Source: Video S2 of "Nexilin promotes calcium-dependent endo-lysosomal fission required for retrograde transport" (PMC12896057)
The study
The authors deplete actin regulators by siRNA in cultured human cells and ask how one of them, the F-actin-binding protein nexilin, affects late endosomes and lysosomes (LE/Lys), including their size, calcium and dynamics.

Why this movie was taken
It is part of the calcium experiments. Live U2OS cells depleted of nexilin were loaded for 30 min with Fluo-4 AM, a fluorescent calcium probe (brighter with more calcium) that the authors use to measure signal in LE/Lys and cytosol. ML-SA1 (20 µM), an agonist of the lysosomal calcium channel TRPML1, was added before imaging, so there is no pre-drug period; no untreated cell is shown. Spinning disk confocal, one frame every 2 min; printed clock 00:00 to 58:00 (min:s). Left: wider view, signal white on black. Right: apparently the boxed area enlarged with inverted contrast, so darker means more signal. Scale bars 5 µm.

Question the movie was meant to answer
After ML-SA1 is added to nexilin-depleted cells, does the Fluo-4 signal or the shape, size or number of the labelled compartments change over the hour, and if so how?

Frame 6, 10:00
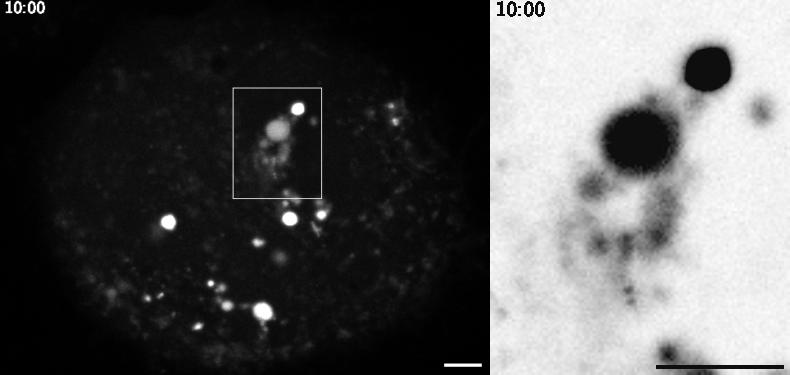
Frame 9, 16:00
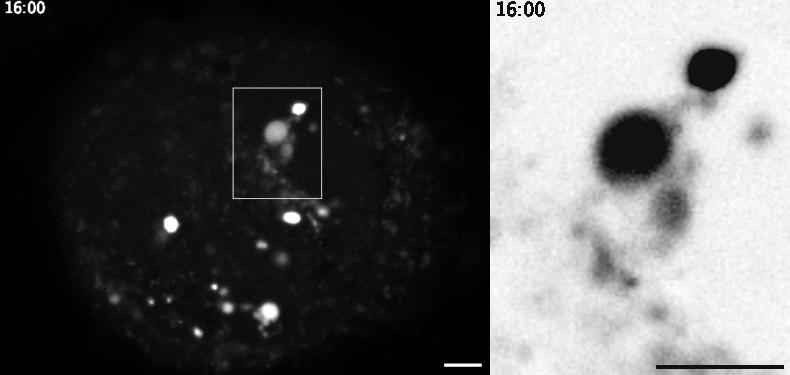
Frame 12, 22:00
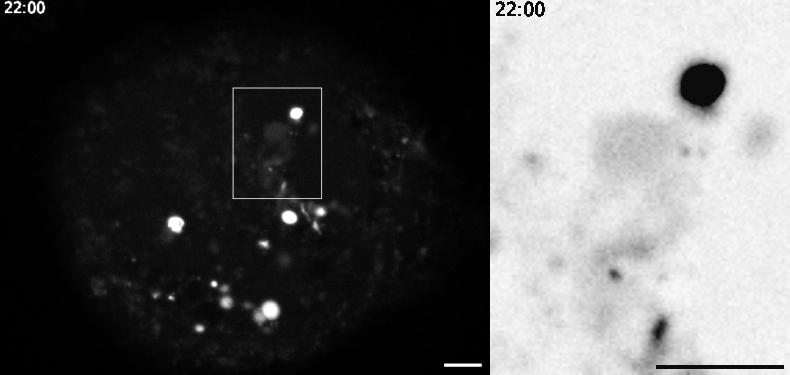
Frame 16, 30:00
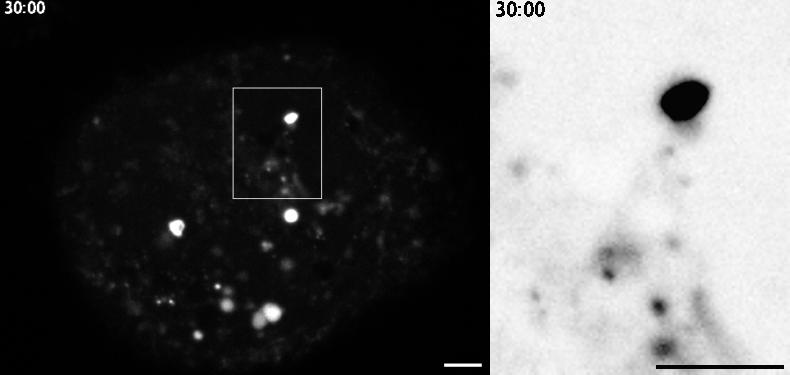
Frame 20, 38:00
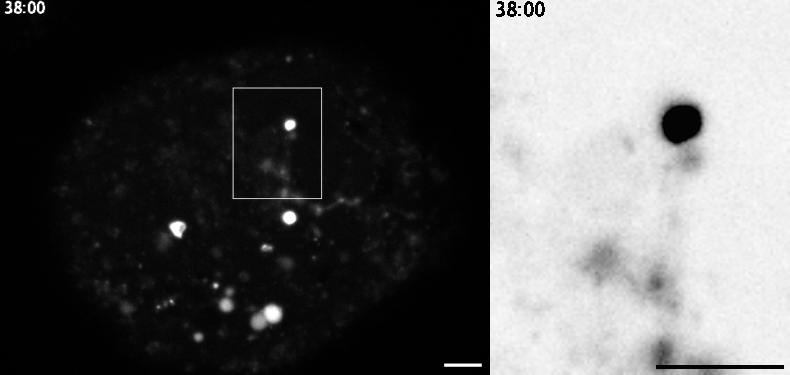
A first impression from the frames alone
One vacuole's Fluo-4 signal falls below cytosol level after about 20 min of stability, leaving a dark round lumen. Seen: the vacuole holds strong signal to 20:00, is a weak uniform patch of similar extent at 22:00, and is a rounded area darker than cytosol from 24:00 to about 32:00, while the bright body beside it stays bright. Inference: falling below cytosol is not what simple leak equalisation predicts. Loss of luminal calcium, active dye removal, or re-acidification weakening Fluo-4 binding fit better. The delay and all-or-none character suggest a threshold in one compartment rather than graded emptying when the agonist arrives. A different, unlabelled vacuole replacing it in the plane is not excluded.

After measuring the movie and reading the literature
Two touching vacuoles lose their dye signal together
In one drug-treated human cell, a large dye-filled vacuole and a smaller one touching it lost most of their glow within the same two minutes, about 20 minutes into the recording, and the large one became a round hole darker than the surrounding cell.

This is one event in one cell, and its cause and mechanism cannot be tested here: there is no untreated Fluo-4 movie, no dye that ignores calcium, no pH or membrane marker, and one plane every 2 min. The only mechanism test possible, a rise in cytosol signal around the vacuole, was negative, though a small rise would be missed.

The observation itself holds. In the left panel, where this vacuole is not saturated, it rose from 149 to about 180 and stayed there until 20:00, then read 42 at 22:00 and 7.8 at 24:00 with cytosol at 14 and the outside near zero. It stayed at about half of cytosol until 32:00.

It is probably loss of signal in place. At 22:00 the vacuole is a scaled-down copy of itself, with the same edge profile and no shift (slope 0.166, r 0.92), whereas artificial blur widened the edge. The dark disc is close in size to the bright one. Against this, a separate faint body fell by about half in the same step, so some local change of focus is not excluded.

The first reader described one compartment. There were two: of 21 bright peaks at 20:00, the only 2 that lost more than half of their excess signal were the large vacuole and a smaller one touching it, with 16% and 19% left. Four of the others are saturated, including the large bright neighbour. The satellite is not spill-over, as the mirror position shows no glow, but it fell only to about cytosol level in a fixed aperture; a dark hole is visible there when followed by eye. A shared event or joined lumens fits better than a threshold in a single vacuole.

Passive calcium release should not, at neutral pH, leave a dye-filled lumen below cytosol. Either dye left or the lumen was acid. Dye discharge is slightly favoured by the paired fall; acidification is nearly as likely, since ML-SA1 lowers lysosomal pH within 10 min elsewhere. The zone later brightened to 30 against cytosol 9, which fits retained dye or reloading, but these pale bodies may be others.

The paper cites this movie as calcium release, tubulation and fission giving smaller organelles. For this step a hole of similar size remained, so fission does not explain the loss. No figure opened plots the movie. Lysosomal content release under ML-SA1 is known from bulk assays. The value here is a caution: fading Fluo-4 need not mean calcium release.

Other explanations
1. Calcium loss with dye retained, helped by acidification (about 35%). FOR: ML-SA1 took lysosomal pH from 5.6 to 4.45 in 10 min in another system (PMC11599452); acid weakens Fluo-4 calcium binding; late signal return fits retained dye. AGAINST: that change was complete by 10 min and measured over populations; here signal rose for 20 min and then fell in 2 of 21 peaks.
2. Movement or focus, with empty vacuoles moving in (about 20%). FOR: single plane, cell changing shape, many holes, and a separate faint body halved in the same step. AGAINST: scaled-copy profile, no shift, similar disc size; 19 of 21 peaks did not halve.
3. Simple rupture and equalisation (within the 40% only if followed by resealing and clearance): alone it gives cytosol level, which fits the satellite but not the large vacuole. Light damage as trigger is not excluded.
4. Bleaching, scaling or frame error (<3%): other bodies hold in the same frames.
5. Fission, the authors' general reading of the movie: does not explain this step, since a hole of similar size remains at 24:00; it looks two-lobed by 28:00, so later division is possible.
ML-SA1 or nexilin loss as cause: untestable, no untreated, pre-drug or control-siRNA Fluo-4 movie.

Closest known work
Nearest opened: PMC12896057 (source), same movie, stated as calcium release and fission. Left as new: in this one event signal fell below cytosol in a vacuole that had not shrunk, together with a touching satellite.
PMC11599452 (opened, passages): ML-SA1 releases lysosomal calcium, acidifies lysosomes in 10-15 min and promotes vesicle fusion; uses peri-lysosomal GCaMP and population pH, not luminal Fluo-4 in single vacuoles.
PMC10326073 (opened, passages): ML-SA1 drives TRPML1-dependent lysosomal exocytosis, judged by bulk release; no single-vacuole imaging in the passages read.
PMC10459729 (abstract only): acridine orange reports lysosomal membrane leakage, a known class of luminal dye loss.
PMC8986845 (abstract only): calcium-activated repair of injured lysosomes.
Ten searches of openly licensed titles and abstracts gave no description of a Fluo-4-filled vacuole falling below cytosol with its neighbour; this is a limited search.

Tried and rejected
Defocus: profile scaling and blur control do not support it, but blur is not a true z-model. Cytosolic release transient: none seen in three rings, low sensitivity. Transfer of the tubular body into the vacuole between 08:00 and 10:00: vacuole maximum 188 to 186, not supported, though that body was saturated. Cell-wide emptying: rejected, 19 of 21 peaks did not halve at the step. Satellite glow as spill-over: rejected, mirror position 16. Satellite below cytosol: not confirmed in a fixed aperture. Identity of the late pale bodies: unsettled. Tracking of the faint right-hand body in the enlarged panel failed because it locked on the bright neighbour; the dark-hole counts were not used.

